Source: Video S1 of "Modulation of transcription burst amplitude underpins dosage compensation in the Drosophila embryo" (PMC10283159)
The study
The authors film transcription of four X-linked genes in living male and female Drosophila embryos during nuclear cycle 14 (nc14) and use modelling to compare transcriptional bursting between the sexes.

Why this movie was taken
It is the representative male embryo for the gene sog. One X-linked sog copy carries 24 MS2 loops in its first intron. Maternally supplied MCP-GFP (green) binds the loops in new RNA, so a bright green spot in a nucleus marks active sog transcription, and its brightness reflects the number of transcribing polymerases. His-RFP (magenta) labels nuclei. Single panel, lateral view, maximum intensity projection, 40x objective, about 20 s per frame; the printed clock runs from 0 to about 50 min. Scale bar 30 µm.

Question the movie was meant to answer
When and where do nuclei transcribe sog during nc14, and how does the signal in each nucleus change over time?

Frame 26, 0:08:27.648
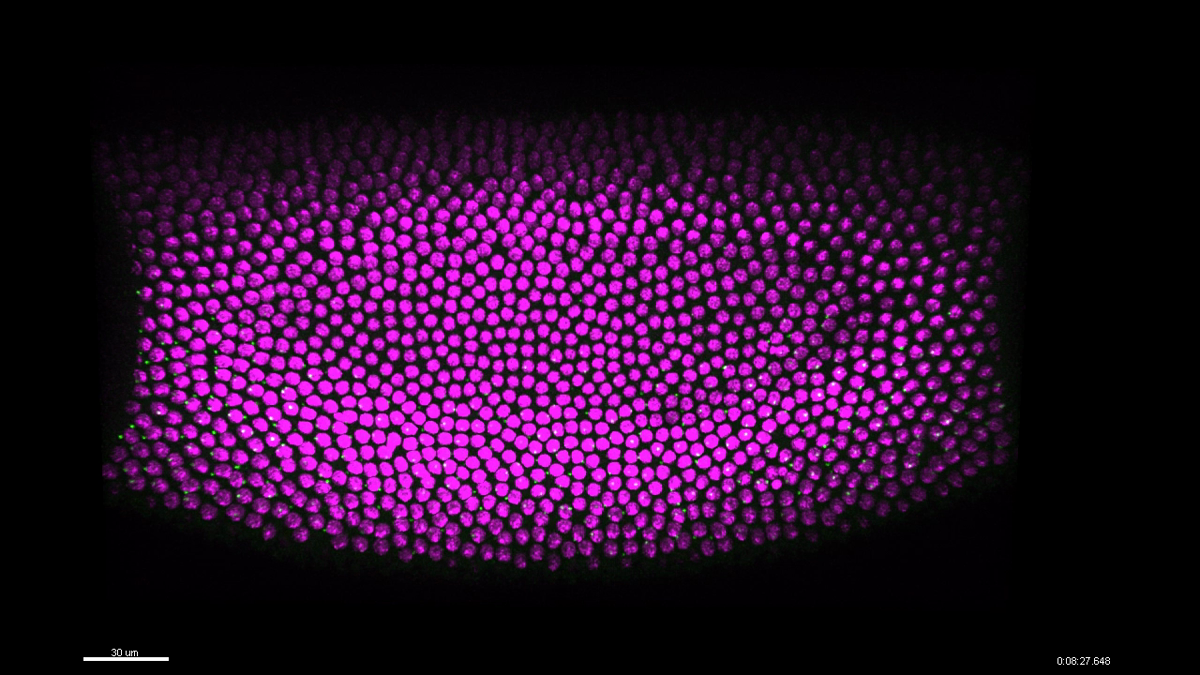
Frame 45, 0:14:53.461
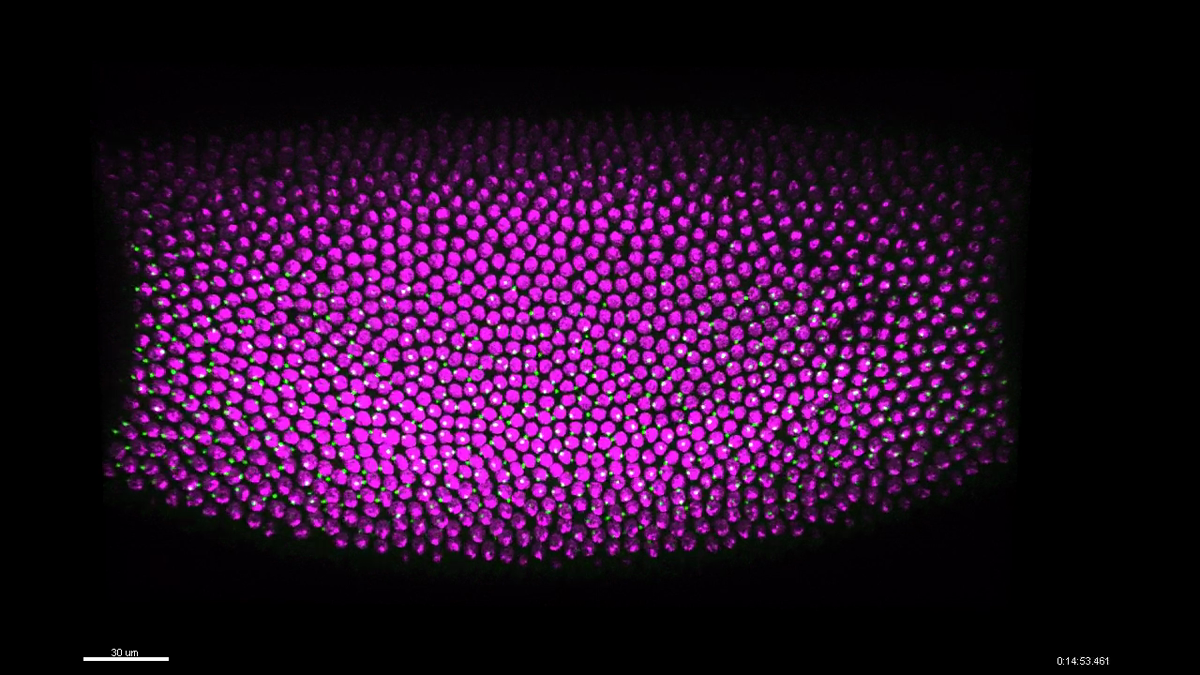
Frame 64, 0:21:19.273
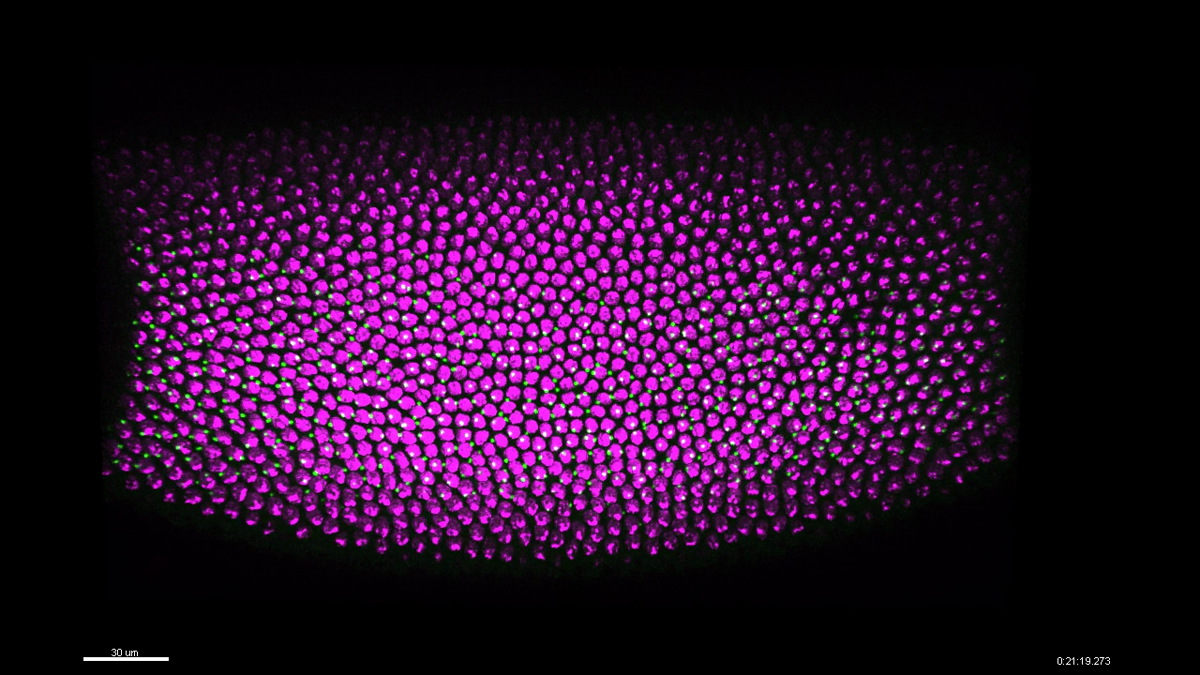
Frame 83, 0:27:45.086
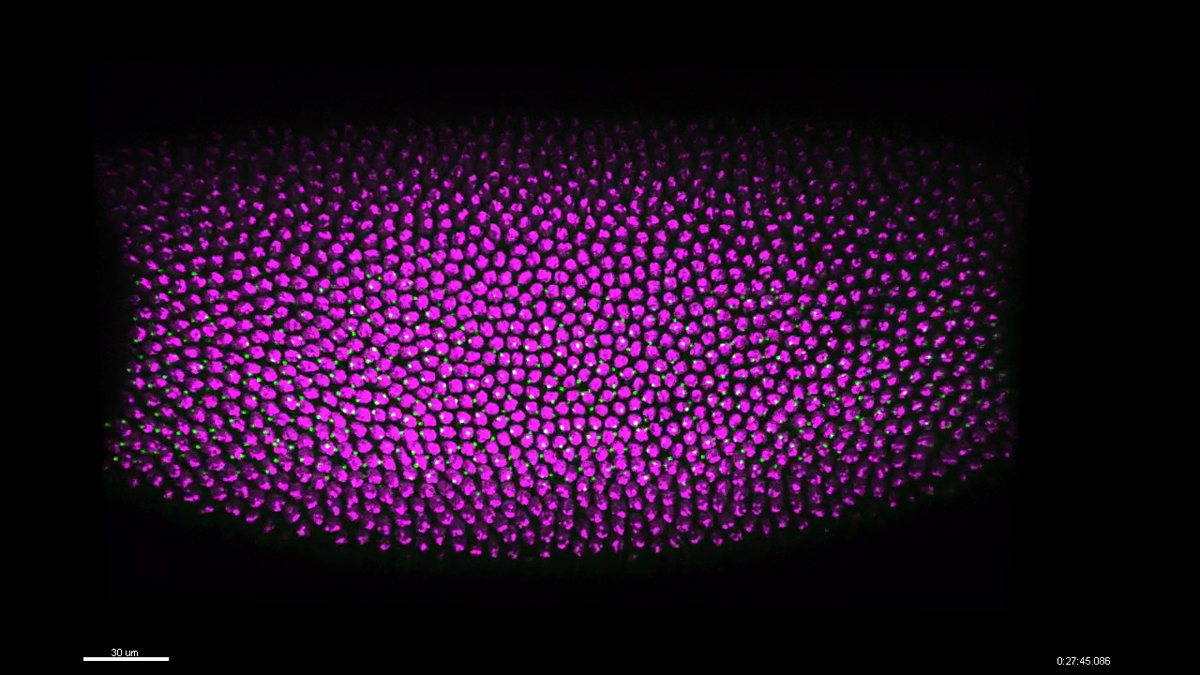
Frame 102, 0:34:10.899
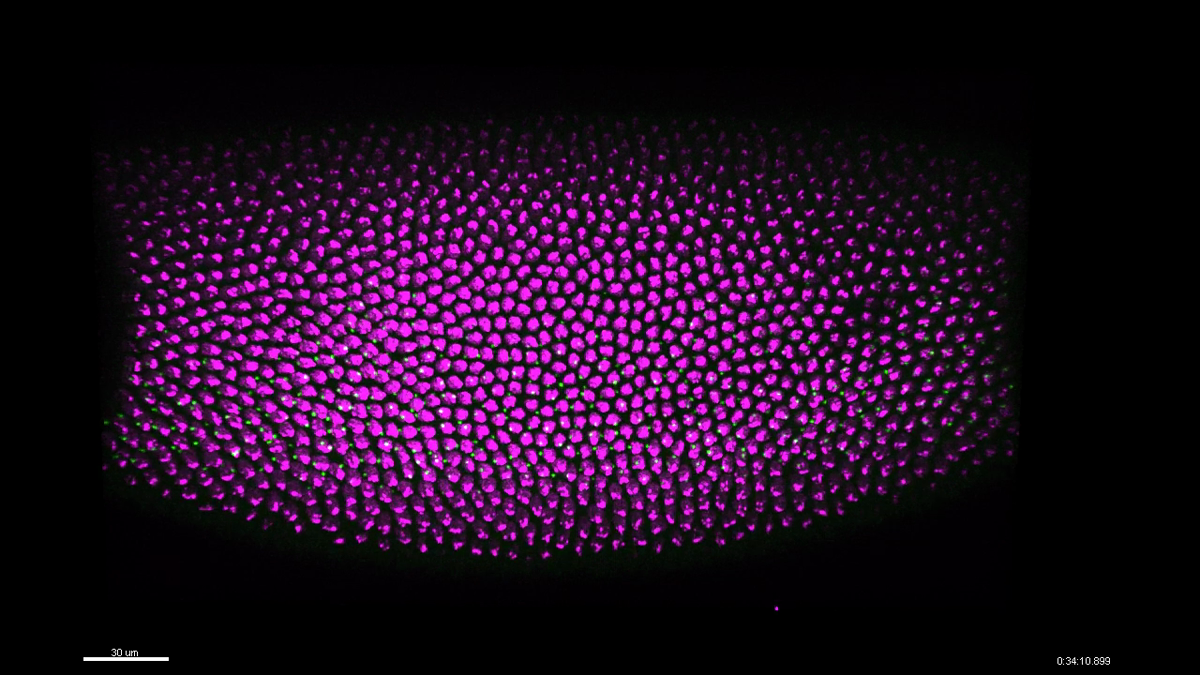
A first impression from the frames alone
Presumed mesoderm nuclei start sog, then lose it row by row over about ten minutes. Seen: spots are present in the most ventral visible rows by about 15 min. They thin gradually until several rows with visible, nearly stationary nuclei are almost spotless beside an active row at about 28 min. Known: Snail represses sog in the mesoderm. Inference: repression becomes effective only after sog has restarted, so the sharp border is carved by shutdown rather than set from the start. The loss takes many minutes, which suggests that new initiation fades or ends at different times in different nuclei. Curvature at this edge could hide some spots.

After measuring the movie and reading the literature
Belly-side nuclei start sog, then shut it off
In two filmed fly embryos, most visible nuclei just below the sog stripe, in the presumed mesoderm, switched sog on after the last division and almost all then lost the signal, belly side first; live-imaging papers already attribute this to the Snail repressor.

What cannot be tested comes first: these movies contain no Snail signal, no mutant and no ventral midline, so the cause is taken from print.

What is seen is solid. Of 120 visible nuclei in the four rows just ventral of the later sog border, 87 switch sog on after the nc13 division, at almost the same time as the neighbouring ectoderm, and 82 of those 87 have no spot by frames 95-100. In the adjacent band only 12 of 135 have gone dark. The second sog embryo gives 117 of 134 on, then 110 of 117 off. Nuclei further from the border lose their spots earlier, at about 3.5 min per row in both. Clearing begins a little before the reader's window and takes about 15 min.

It is not simply an imaging effect. The nuclei drift about 3 px, the result holds over a nearly threefold range of thresholds, and in-band nuclei with similarly dim histone signal still carry spots at frame 83 in 40 of 57 cases, against 2 of 93 ventrally. Limb losses do lower detection, however, and may account for some of the 33 nuclei that never appeared.

The reader's core idea, that the border is sharpened by shutdown after a restart, is supported for the nuclei that came on. The added inference, that a loss lasting many minutes means slowly fading initiation, is not. The paper's own dwell time for polymerase on sog is about 11-15 min (Fig 3B), so run-off after an early stop could produce the fade. Bright spots also outlast dim ones (rs 0.60 and 0.68), so part of the ventral-to-dorsal order may be detectability, although it remains among the brighter half. A few nuclei return after gaps over 5 min (6 of 87, 5 of 117).

Nor is it new. The source authors excluded these nuclei because they were "undergoing repression ... by Snail" and show only the finished border (Fig 1C). PMC11993255 reports reactivation and then progressive nc14 repression of endogenous sog in the mesoderm, delayed when Snail is reduced. PMC12402238 measures Snail and sog output together and finds a steep relation. What is left is the order and rate of loss across rows in two embryos, an expected consequence of a rising, graded repressor.

By file order the main movie is more likely the female (Video S2); the pattern is the same in both. The verdict: real, mostly rightly interpreted, and already known.

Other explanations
1. Curvature or depth hides spots (about 3% as main cause). Against: same nuclei, near-constant position, earlier spots; brightness-matched in-band nuclei keep spots, 40 of 57 against 2 of 93. For: even at frame 45 matched in-band detection was 65 of 78 and ventral 57 of 97, and His-RFP fell 14-17% ventrally against 12% in the band. Brightness matching is not depth matching.
2. Bleaching or the general late decline of sog (about 1%). Against: only 12 of 135 band nuclei are off by frames 95-100.
3. Movement of active nuclei (<1%). Against: 3 px drift.
4. Loss of activation rather than Snail repression (about 5%). Not testable in these pixels; disfavoured by PMC11993255.
5. Run-off plus a brightness-dependent detection limit shapes the fade and some of the row order. This probably contributes and does not compete with Snail as the cause.

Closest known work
Nearest: PMC11993255 (opened). Same: live endogenous sog on in presumptive mesoderm in nc13, reactivated in nc14, "progressively repressed ... via increasing levels of Sna", per-nucleus reactivation and repression times. Differs: mesoderm nuclei pooled; Snail lowered by Dorsal export.
PMC12402238 (opened). Same: sog-MS2 silenced in nc14 mesoderm, repression-onset distribution, with Snail protein measured. Differs: no row-by-row order in the passages read.
PMC6927530 (opened): sog_Distal reporter; tracks the ventral border and attributes it to Snail.
Bothma 2011, PMC3186076, and Whitney 2022, PMC9687063: not available to open.
Left as new: only the ventral-to-dorsal order and its rate in two embryos.

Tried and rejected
Low threshold (DoG 8-15) rejected: picks up nuclear texture and codec-sharpened frames. My earlier figure of about 2 min per row came from medians of the outer rows only; the regression over all ever-on nuclei gives about 3.5. Fall time from 60% of peak to off (medians 0-6.5 frames) was too noisy, in display-scaled movies, to separate abrupt stop from run-off. Mew as a visibility control is weak because spots are sparse. Could not be run: Snail levels, snail mutant, 5'/3' loops, ventral view, depth-matched control, other replicate embryos.

